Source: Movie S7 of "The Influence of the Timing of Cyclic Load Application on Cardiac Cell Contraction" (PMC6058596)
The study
The authors build a device that stretches cultured neonatal rat heart muscle cells cyclically while pacing them with electrical pulses, with a controlled delay between the two, and film the cells live. Cells are grown in micropatterned rectangles (20 × 50 or 20 × 100 µm) on a soft polyacrylamide gel bonded to a silicone chamber.

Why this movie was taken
It tests whether the setup can be used for calcium imaging. Cells carry GCaMP5, a genetically encoded calcium indicator delivered by adenovirus (grey, brighter when calcium rises). The caption mentions electrical field stimulation only, not stretch. The paper's experiments used 1 Hz pacing at 25°C; the rate is not stated separately for this movie, and the pulses are not marked in the first and last frames. Single panel, spinning disc confocal, 40x objective. The printed clock runs from 0.00 to 3.12 s over 105 frames, about 0.03 s apart, played in real time. Scale bar 25 µm.

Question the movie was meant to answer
Does the calcium signal in the cell change over time during electrical pacing, and if so, when and where?

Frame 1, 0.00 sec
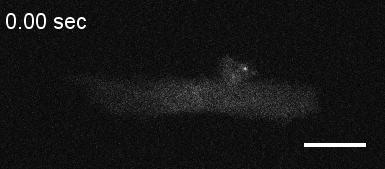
A single neonatal rat heart muscle cell has spread along its adhesive rectangle, filling about 95-100 µm by roughly 15 µm, so it probably sits on the 20 × 100 µm pattern. This elongated shape is known to align myofibrils along the long axis. In such cells, a field pulse depolarises the membrane and opens L-type calcium channels; the entering calcium triggers ryanodine receptors to release more from the sarcoplasmic reticulum. Calcium binding to troponin C then permits contraction, and SERCA and the sodium-calcium exchanger clear it so the cell relaxes. Neonatal cells, with sparse T-tubules and immature reticulum, lean more on entry across the surface membrane. GCaMP5 reports cytosolic calcium, though its binding kinetics blur the fastest steps. The experiment asks whether pacing drives such transients, and whether they rise everywhere together or spread as a wave.

At this moment the cell appears to be near diastole: GCaMP5 is dim and diffuse from end to end, with no local release site or wavefront. The slightly brighter middle could simply reflect greater thickness or more indicator. A small lobe on one flank holds a bright, compact spot, perhaps aggregated indicator or part of an attached cell. One frame cannot distinguish true rest from the tail of an earlier transient.

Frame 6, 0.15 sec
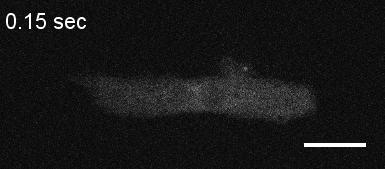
The cell has just begun a calcium transient. GCaMP5 is still fading slightly, by roughly a tenth, until 0.12 s, then brightens along most of the cell body in the single step to 0.15 s. Both arms gain signal within that one frame interval, with no travelling front, which fits a field pulse depolarising the whole membrane almost at once. Calcium entry through L-type channels, amplified by reticulum release, is the likely source, although the pulse is unmarked and a spontaneous beat is not excluded. A regenerative calcium wave is unlikely: such waves ran at about 118 µm/s in permeabilised rat heart (PMC9842683) and would need most of a second to cross this cell.

The rise is uneven. In proportion to their resting signal both arms gain more (about 60-70%) than the strip at the middle (about 40%), and two areas flanking that strip gain least. A nucleus may lie there and lag the cytosol, but it is not labelled. The side lobe does not brighten and its spot dims, perhaps through a focus shift as contraction starts. The slow fade before the rise suggests that the first frames caught the tail of an earlier transient, close to diastole but not full rest.

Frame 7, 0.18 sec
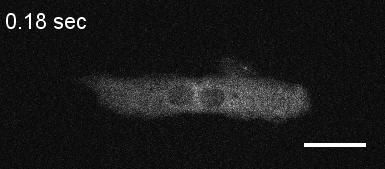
The calcium transient is still climbing, and the cell has started to contract. GCaMP5 brightens again along both arms in this single step, still without a travelling front, and both ends draw inward: the blunt end by roughly 2-3 µm and the tapered tip apparently by more, although its faint edge is hard to place. Calcium is probably already binding troponin C and letting cross-bridges pull along the long axis while release continues. Shortening also concentrates the indicator slightly, but a few percent is too little to explain this rise.

Two round, dim areas now stand out mid-cell, separated by a bright strip of cytoplasm. They are probably two nuclei, common as rat heart cells mature after birth, and they refine the earlier guess of one. Their signal has risen less than the surrounding cytosol, either because calcium enters nuclei with a delay or because they hold little indicator; later brightening would favour delay. The side lobe barely responds.

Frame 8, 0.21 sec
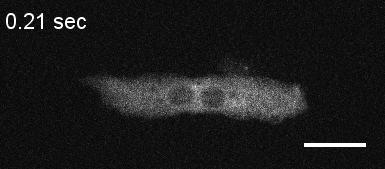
The calcium transient is still rising along the whole cell while contraction continues. GCaMP5 gains about a fifth to a third in every region, proportionally most in the tapered arm, which is catching up with the arm that has the blunt end. Release and entry therefore still outpace removal from end to end. The cytoplasm between the two presumed nuclei and beside the one nearer the blunt end is now the brightest, perhaps because reticulum is packed around the nuclei, but the cell could also simply be thicker there.

The nuclei brighten too, though a little less than the cytosol around them, so they still stand out as dark discs. This fits either delayed calcium entry or little nuclear indicator, with some of their gain probably coming from out-of-focus cytosol.

The blunt end pulls in by roughly another 1.5 µm and its edge straightens, probably as myofibrils pull against the remaining adhesions. The tapered arm shortens by about 2 µm at the same time, so both halves of the cell keep pulling toward the middle.

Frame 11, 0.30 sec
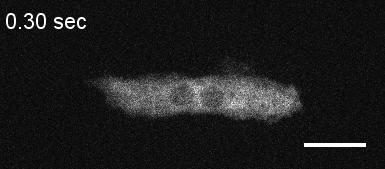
The cell is still shortening, while its calcium transient climbs more slowly and is probably nearing its plateau. GCaMP5 gains only about a fifth over these 90 ms, compared with the abrupt early steps. Release has probably slowed and is being balanced by SERCA and the sodium-calcium exchanger. Free calcium may even have peaked already, since GCaMP5 lags it, and thickening of the shortening cell could add some signal.

Both ends draw toward a nearly stationary middle, each by about 2-3 µm, with the movement slowing by 0.30 s. Force therefore continues to build shortening after the steepest calcium rise, as expected when cross-bridges work against an elastic gel.

The nuclei remain darker than the cytosol but are catching up: they brighten by about a third, against about a fifth in the cytoplasm around them. Nuclear signal that keeps climbing as the cytosol levels off favours delayed calcium entry over a lack of nuclear indicator, although out-of-focus cytosol could contribute. In neonatal mouse heart cells paced at 1 Hz, nuclear transients are likewise slower than cytosolic ones (PMC4405540). The side lobe does not join the transient.

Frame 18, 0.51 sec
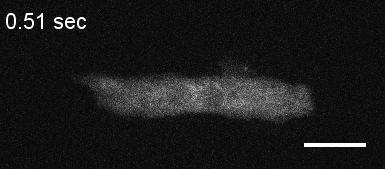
The cell passes from peak contraction into relaxation as its cytosolic calcium falls. It stays maximally shortened from about 0.30 to 0.42 s, while GCaMP5 holds and then begins to fade. Dimming becomes clear along both arms from 0.45 to 0.51 s, without a receding front. SERCA and the sodium-calcium exchanger are probably now outpacing calcium supply, although GCaMP5 unbinding may delay the apparent fall.

Lengthening starts at about 0.45 s and is fast: each end moves outward by roughly 4-5 µm in the last 60 ms. As calcium leaves troponin C and cross-bridges detach, the stretched gel and the cell's own elasticity probably pull it back out. The longer cell also thins, adding slightly to the dimming.

The presumed nuclei reach their highest signal only at about 0.39-0.42 s, then fade by roughly a tenth while the cytosol around them loses about a fifth and the arms more. They stand out much less by 0.51 s, though still slightly darker. This favours slower nuclear calcium exchange over a lack of nuclear indicator, though out-of-focus cytosol could contribute. The cell remains brighter than at the start, so calcium clearance is probably incomplete.

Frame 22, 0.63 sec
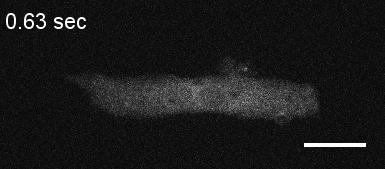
The cell nearly finishes re-lengthening while its cytosolic calcium keeps falling. Each end moves outward by about 2-3 µm, mostly by 0.57 s, and then barely shifts. GCaMP5 instead fades steadily along both arms through 0.63 s, with no receding front. Enough calcium has probably left troponin C for most cross-bridges to detach, so the gel and the cell's elastic elements have little recoil left to deliver. SERCA and the sodium-calcium exchanger can still be removing the remaining calcium, although slow GCaMP5 unbinding would also make the signal outlast the mechanical relaxation.

The presumed nuclei now nearly match the cytosol around them, while the strip between them stays slightly brighter. This continues to favour slower nuclear calcium decline.

The side lobe's bright spot sharpens again as the cell extends, without a matching rise in the cell body. This supports the earlier suggestion that its dimming was a focus shift, not a calcium response. The cell still seems brighter than at the start, so full diastole is probably not yet restored.

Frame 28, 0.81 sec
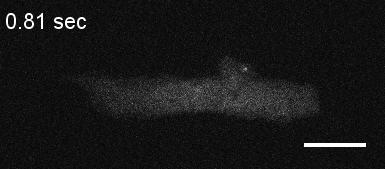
The cell is now in late relaxation: its length is almost restored while cytosolic calcium still appears to be falling. The blunt end moves outward by less than about 0.5 µm, and the faint tapered tip shows no clear shift, yet GCaMP5 keeps fading gradually along both arms and the middle, with no front. Thinning can therefore explain little of this decline. SERCA and the sodium-calcium exchanger are probably removing the last of the calcium, below the level that sustains much cross-bridge force, but slow GCaMP5 unbinding at about 25°C could produce much of the same tail.

The presumed nuclei and cytosol now fade together, and the central strip is only slightly brighter, so the earlier gradients have largely evened out.

The side lobe becomes fuller and its spot sharper as the cell dims. Returning focus probably explains this better than calcium entry, though a small delayed rise in the lobe is not excluded. No second transient has begun.

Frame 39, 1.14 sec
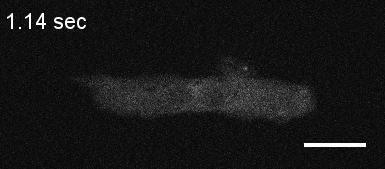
The cell completes diastole and then fires a second calcium transient. Until 1.11 s GCaMP5 keeps fading evenly from end to end while both ends hold still, so the remaining decline is probably calcium removal and slow indicator unbinding, with little force left. In the single step to 1.14 s both arms brighten together with no visible front, and the blunt end has already pulled in by about 1-1.5 µm, so calcium is again activating the myofibrils.

The two upstrokes begin 0.99 s apart and reach almost the same level in their first frame. That fits field pacing at about 1 Hz and makes a chance spontaneous beat less likely, although regular automaticity is not excluded because the pulses are unmarked.

The presumed nuclei, nearly indistinguishable from the cytosol at 1.11 s, stand out dark again around the bright central strip. Their repeated lag strengthens the case for delayed nuclear calcium entry. The side lobe and its spot show no clear change in this first step, so the lobe neither joins the new transient nor has yet moved out of focus.

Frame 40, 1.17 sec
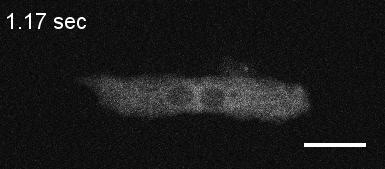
The second calcium transient is in its steep upstroke, and shortening is speeding up with it. GCaMP5 brightens strongly along both arms and in the strip between the presumed nuclei within this one 30 ms step, again with no travelling front, so calcium supply still far outpaces SERCA and the sodium-calcium exchanger. The blunt end pulls in by roughly 2-2.5 µm and the tapered end by a similar amount or slightly more, so myofibrils in both arms are probably activated together. The brightening is too large for shortening alone to explain.

This step closely repeats the one ending at 0.18 s in both calcium rise and retraction, as expected if each field pulse triggers a similar release, though the pulses remain unmarked.

The presumed nuclei brighten as well, but by less than half as much as the cytosol around them, so they now stand out as two sharply bounded dark discs, repeating their lag. The side lobe's spot dims and blurs as the body contracts, consistent with movement out of focus.

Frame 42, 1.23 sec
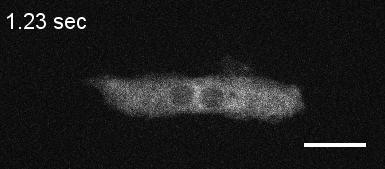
The cell is still raising cytosolic calcium in its second transient, but the climb is slowing while shortening continues. GCaMP5 brightens along both arms by 1.20 s and gains less by 1.23 s, again with no front. Release and entry are probably being met increasingly by SERCA, the sodium-calcium exchanger and calcium buffers, though slow GCaMP5 binding prevents timing the true peak.

The blunt end pulls in by roughly 2-2.5 µm, more of it in the first step, and the tapered end by a similar or slightly larger amount. Both arms therefore keep pulling toward the middle as gel resistance builds.

The strip between the presumed nuclei and the cytoplasm beside the one nearer the blunt end are brightest, as in the first beat. This repetition suggests a fixed cause, such as dense perinuclear reticulum or local thickness, rather than random release. The presumed nuclei stay well below the cytosol but now brighten by the same proportion, about a third, so they follow its rise from behind rather than staying silent. The side lobe's spot blurs almost away without a calcium rise of its own.

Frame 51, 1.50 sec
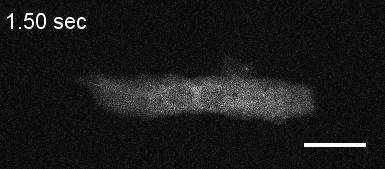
The cell finishes its second contraction and is now relaxing quickly as cytosolic calcium falls. Both ends creep in by another 1-2 µm until about 1.32 s and hold near there to 1.41 s, while GCaMP5 climbs a little further and stays on its plateau. Slight lengthening follows by 1.44 s, then each end moves outward about 4-5 µm in 60 ms as GCaMP5 dims along both arms together. Cross-bridges are probably detaching as SERCA and the sodium-calcium exchanger outpace supply, letting the gel and the cell's elasticity recoil. Relaxation again starts roughly 0.3 s after the upstroke, so both beats follow a similar time course.

The presumed nuclei brighten by about a fifth until 1.35 s, while the cytosol around them gains little more than a tenth, and then hold nearly steady to 1.50 s as that cytosol loses about a fifth. They therefore lose contrast in two ways: first by catching up, which supports delayed calcium entry, and then by fading later than the cytosol, which supports slow exit. Out-of-focus cytosol could contribute. The side lobe's spot reappears as the body extends and dims, again fitting a return to focus.

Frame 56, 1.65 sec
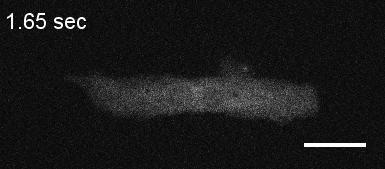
The cell finishes most of its second re-lengthening before its calcium signal has finished falling. The blunt end moves outward by about 1.5-2 µm, mostly by 1.53 s, and the tapered tip by roughly 4 µm, mostly by 1.56 s, although its faint edge makes that figure uncertain. GCaMP5 keeps fading along both arms through 1.65 s, with no receding front. Most cross-bridges have probably detached, while SERCA and the sodium-calcium exchanger clear the remaining calcium and slow GCaMP5 unbinding prolongs the tail. Because most of this fading follows the fast lengthening, thinning can explain little of it.

The first beat slowed in the same way by about 0.57 s, so relaxation as well as the upstroke repeats at roughly one-second spacing, as expected if each beat follows a field pulse.

The presumed nuclei become hard to tell from the surrounding cytosol, while the strip between them stays slightly brighter, again consistent with slower nuclear calcium exchange. The side lobe's spot stays visible as the body dims, still best explained by its return to focus.

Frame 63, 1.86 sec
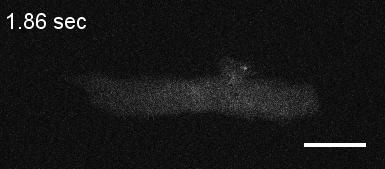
The cell is in late relaxation of its second beat, with cytosolic calcium apparently still falling after movement has almost stopped. GCaMP5 fades gradually along both arms and the middle through 1.86 s, without a front, while the blunt end stays within about 0.5 µm of its place and the faint tapered tip shows no clear shift. Thinning therefore explains little of the fade. SERCA and the sodium-calcium exchanger are probably clearing residual calcium too low to sustain much force, with slow GCaMP5 unbinding prolonging the tail. The central strip between the presumed nuclei loses most of its contrast, so internal gradients are evening out again.

The side lobe becomes fuller, and its base outshines the adjacent cell body by 1.86 s. Because the ends are nearly still, return to focus is less secure than earlier notes implied: slow settling in height could explain this, but so could a small, delayed calcium rise in the lobe, or in a separate attached cell. No third transient has begun.

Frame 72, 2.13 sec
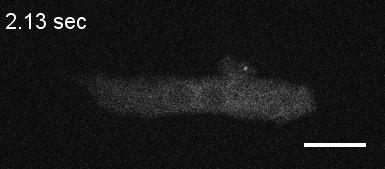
The cell reaches its lowest cytosolic calcium since the second beat, then fires a third transient. GCaMP5 fades evenly through 2.10 s while both ends hold still, as expected from slow calcium clearance and indicator unbinding. Within the next 30 ms both arms brighten together without a visible front, most strongly toward the blunt end, which has already pulled in by roughly 1-1.5 µm. Calcium is probably reaching troponin C along much of the cell at nearly the same time.

The first and third upstrokes begin about 1.95-2.01 s apart, so the mean interval is close to 1 s. Three evenly spaced beats strengthen the case for 1 Hz field pacing, though the pulses remain unmarked.

The presumed nuclei reappear as darker areas flanking the brighter strip, repeating their lag. The side lobe stays visible while the body fades and does not brighten with this upstroke, so its calcium does not follow the main cell's beat; it may be a separate attached cell.

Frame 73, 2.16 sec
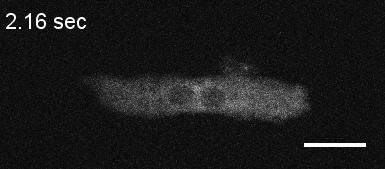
The cell is in the steep upstroke of its third calcium transient, and its myofibrils are already shortening it quickly. GCaMP5 brightens strongly along both arms in this single 30 ms step, again with no front, so L-type entry and reticulum release are probably still far outpacing SERCA and the sodium-calcium exchanger. The blunt end pulls in by about 2-2.5 µm and the shoulder of the tapered arm by a similar amount, while the faint tip moves somewhat farther, by about 3-4 µm. Calcium rise and retraction closely match the steps ending at 0.18 and 1.17 s, so release and contraction show no obvious fading over three beats.

The presumed nuclei gain less than half as much as the cytosol around them and become sharply bounded dark discs beside the bright central strip, a third repeat of their lag.

The side lobe's spot dims without clear sideways movement. If focus is responsible, the shift is mainly in height, as the contracting cell thickens or lifts; a calcium rise in the lobe is not seen.

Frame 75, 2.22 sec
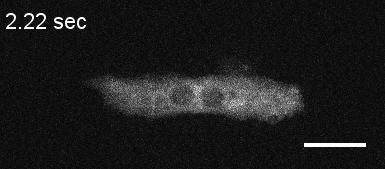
The cell is still raising cytosolic calcium in its third transient, but more slowly, while its myofibrils keep shortening it. GCaMP5 brightens along both arms by 2.19 s and gains less by 2.22 s, with no front, so release and entry are probably being increasingly offset by buffering, SERCA and the sodium-calcium exchanger, though slow GCaMP5 binding hides the true peak.

The blunt end pulls in by about 2.5 µm, shared fairly evenly between the two steps, and the shoulder of the tapered arm by roughly 2 µm. The thin tip beyond the shoulder retracts too, by about 3 µm once its faintness relative to the brightening arm is allowed for, so no adhesion visibly pins it while the rest of the arm shortens.

The cytoplasm between the presumed nuclei and beside the one nearer the blunt end is brightest for a third time, strengthening the case for a fixed local cause. The presumed nuclei still lag. The side lobe's spot persists at 2.19 s, then blurs, with no calcium rise of its own.

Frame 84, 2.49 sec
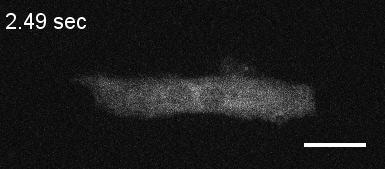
The cell completes its third contraction and enters fast relaxation as cytosolic calcium falls. The blunt end creeps in by about 1.5 µm until 2.34 s and holds near there to 2.40 s, while GCaMP5 climbs slightly to its plateau and begins to dim. Both ends then move outward by about 5-6 µm by 2.49 s, with both arms dimming together and no receding front. SERCA and the sodium-calcium exchanger are probably outpacing supply, so cross-bridges detach and the gel and the cell's elasticity recoil.

Lengthening again starts about 0.3 s after the upstroke, so relaxation timing repeats over three beats, as regular pacing would produce.

The thin tip extends with the rest, so it is carried by the same elastic recoil.

The presumed nuclei lose contrast from about 2.31 s, before the cytosol dims clearly, because they are still brightening while it has levelled off; they then hold while it fades. This again favours delayed nuclear calcium entry and slow exit. The side lobe's spot sharpens only as the body lengthens, consistent with returning focus.

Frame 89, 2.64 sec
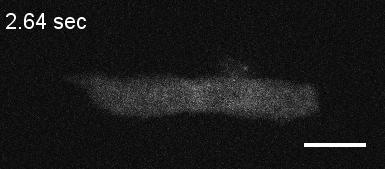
The cell finishes most of its third re-lengthening while its cytosolic calcium is still falling. The blunt end moves outward by about 1.5 µm, mostly by 2.52-2.58 s, and the shoulder of the tapered arm by roughly 2 µm over a similar time. The faint tip seems to travel farther, but its edge is uncertain. GCaMP5 keeps dimming along both arms and the middle through 2.64 s, with no receding front, after the ends have nearly stopped. Most cross-bridges have probably detached and little elastic recoil remains, while SERCA and the sodium-calcium exchanger clear residual calcium and slow GCaMP5 unbinding stretches the tail.

This third match to the late relaxation near 0.63 and 1.65 s suggests that clearance, like release, keeps pace with the beat.

The presumed nuclei now almost blend with the surrounding cytosol, again consistent with slower nuclear calcium exchange. The side lobe's spot sharpens by about 2.55 s without clear sideways movement, fitting a return to focus in height rather than a calcium response.

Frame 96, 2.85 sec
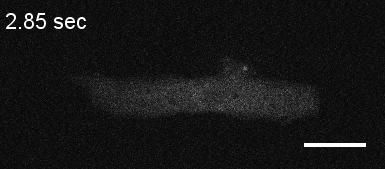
The cell is in late relaxation of its third beat, with cytosolic calcium apparently still falling after nearly all its length has returned. GCaMP5 fades gradually along both arms and the middle through 2.85 s, with no front, while the blunt end stays within about 0.5 µm of its place; the tapered tip is too faint to track. Thinning therefore adds little. SERCA and the sodium-calcium exchanger are probably clearing calcium that no longer sustains much force, with slow GCaMP5 unbinding prolonging the tail. The strip between the presumed nuclei loses most of its contrast, so internal gradients even out for a third time.

The side lobe again becomes fuller, with a distinct spot, as the body dims. Its return at this same phase in all three beats ties it to the main cell's cycle and argues against an independent rhythm. Slow settling back into focus remains likely, but a small, delayed calcium rise would repeat in the same way. No fourth transient has begun.

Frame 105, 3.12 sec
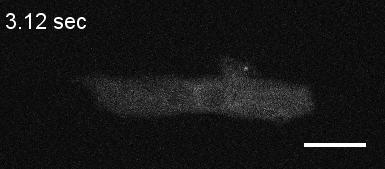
The cell completes its third diastole and starts a fourth calcium transient as the movie ends. GCaMP5 fades evenly through 3.09 s while both ends hold still, so slow calcium clearance and indicator unbinding probably account for the tail. In the last step, to 3.12 s, both arms brighten with no visible front and the blunt end pulls in by about 1.5-2 µm; the tapered arm has at most begun to shorten. Calcium entry and reticulum release are probably reactivating the myofibrils along the whole cell.

The first and fourth upstrokes begin 2.97 s apart, and all four fall at equal 0.99 s intervals to within one frame. Such regularity supports pacing at about 1 Hz. With pulses unmarked, regular automaticity is not formally excluded, but another GCaMP5 cell in the same study, known to be paced, also fires every 0.99 s on its movie's clock, and two independent natural rhythms would be unlikely to match so closely.

The presumed nuclei again emerge darker beside the bright central strip, a fourth repeat of their lag. The side lobe's spot stays sharp despite the early shortening, so the loss of focus proposed earlier is not yet evident in this beat; the lobe shows no clear calcium rise matching the body.

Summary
The heart muscle cell cycles between rest and contraction, and a rise in cytosolic calcium starts each cycle. Field pulses are known to open L-type channels, and the calcium that enters triggers further release from the reticulum. Calcium then activates the myofibrils until SERCA and the sodium-calcium exchanger clear it. The movie shows the calcium and shortening, not these molecules.

GCaMP5 begins to brighten at 0.12-0.15, 1.11-1.14, 2.10-2.13 and 3.09-3.12 s, giving three full beats and the start of a fourth, evenly 0.99 s apart; the first frames show the tail of an earlier transient. Both arms brighten together, without a visible front, and both ends pull inward within about 30-60 ms. Shortening is greatest about 0.2-0.3 s after each upstroke, when the blunt end has moved in about 7.5 µm and the tapered arm 6 µm at its shoulder and about 10 µm at its tip. Fast re-lengthening follows, nearly complete by 0.57, 1.56 and 2.58 s, while GCaMP5 keeps fading until the next beat. Two round areas, probably nuclei, lag the cytosol each time. Shortening does not weaken over three beats; peak and resting GCaMP5 signals both slip by a few percent, as bleaching would produce, so release and clearance probably keep pace.

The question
Yes, the calcium signal changes: it rises and falls repeatedly along the whole cell body, once every 0.99 s. The low signal at 0.00 s, the high signal at 1.23 s, the decline at 0.51 s and the new rises at 2.16 and 3.12 s show this. GCaMP5 in the arms rises about four- to fivefold, and the two arms respond within one 30 ms frame, the one with the blunt end slightly ahead, while the presumed nuclei lag and the side lobe shows no matching rise. Shortening of about 15% is too small to explain the brightening.

The movie clearly answers whether, when and where calcium changes, and shows that the setup can image it. It only partly answers whether pacing causes the beats, because pulses are unmarked and no unpaced period is shown. The even timing, and the same 0.99 s interval in another paced GCaMP5 cell of this study, make pacing the likely cause.

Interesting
First, the presumed nuclei brighten late and less during each upstroke (1.23, 2.16 s). They reach half their rise roughly 20 ms after the cytosol, keep climbing while it levels off, and fall to half about 0.1 s later than it does. Calcium probably enters and leaves them slowly, as in neonatal mouse heart cells paced at 1 Hz (PMC4405540), possibly damping fast signals to nuclear calcium targets. The lag is fairly secure; its cause is moderately so, given out-of-focus cytosol. Nuclear-targeted GCaMP with a DNA stain would test it.

Second, the cell regains its length by about 0.57 s, when GCaMP5 in the arms is still roughly 40-50% of the way up from rest. Residual calcium may be too low to hold force, or the indicator may unbind slowly. The mismatch is secure, its cause uncertain, but slow unbinding is plausible: in spontaneously beating neonatal heart cells, calcium spikes lasted about 535 ms with GCaMP6f but 210 ms with a faster GCaMP (PMC4630588). A faster indicator, with and without SERCA inhibition, could separate these.

Third, the side lobe shows no matching calcium rise. Its spot loses about half its brightness during contraction without moving sideways, returns as the cell lengthens, and sharpens slightly more late in each beat. It may be a separate cell moving in and out of focus, or a compartment with a small delayed rise. Confidence is low. Fast z-stacks with a membrane dye and a calcium-insensitive reference would help.

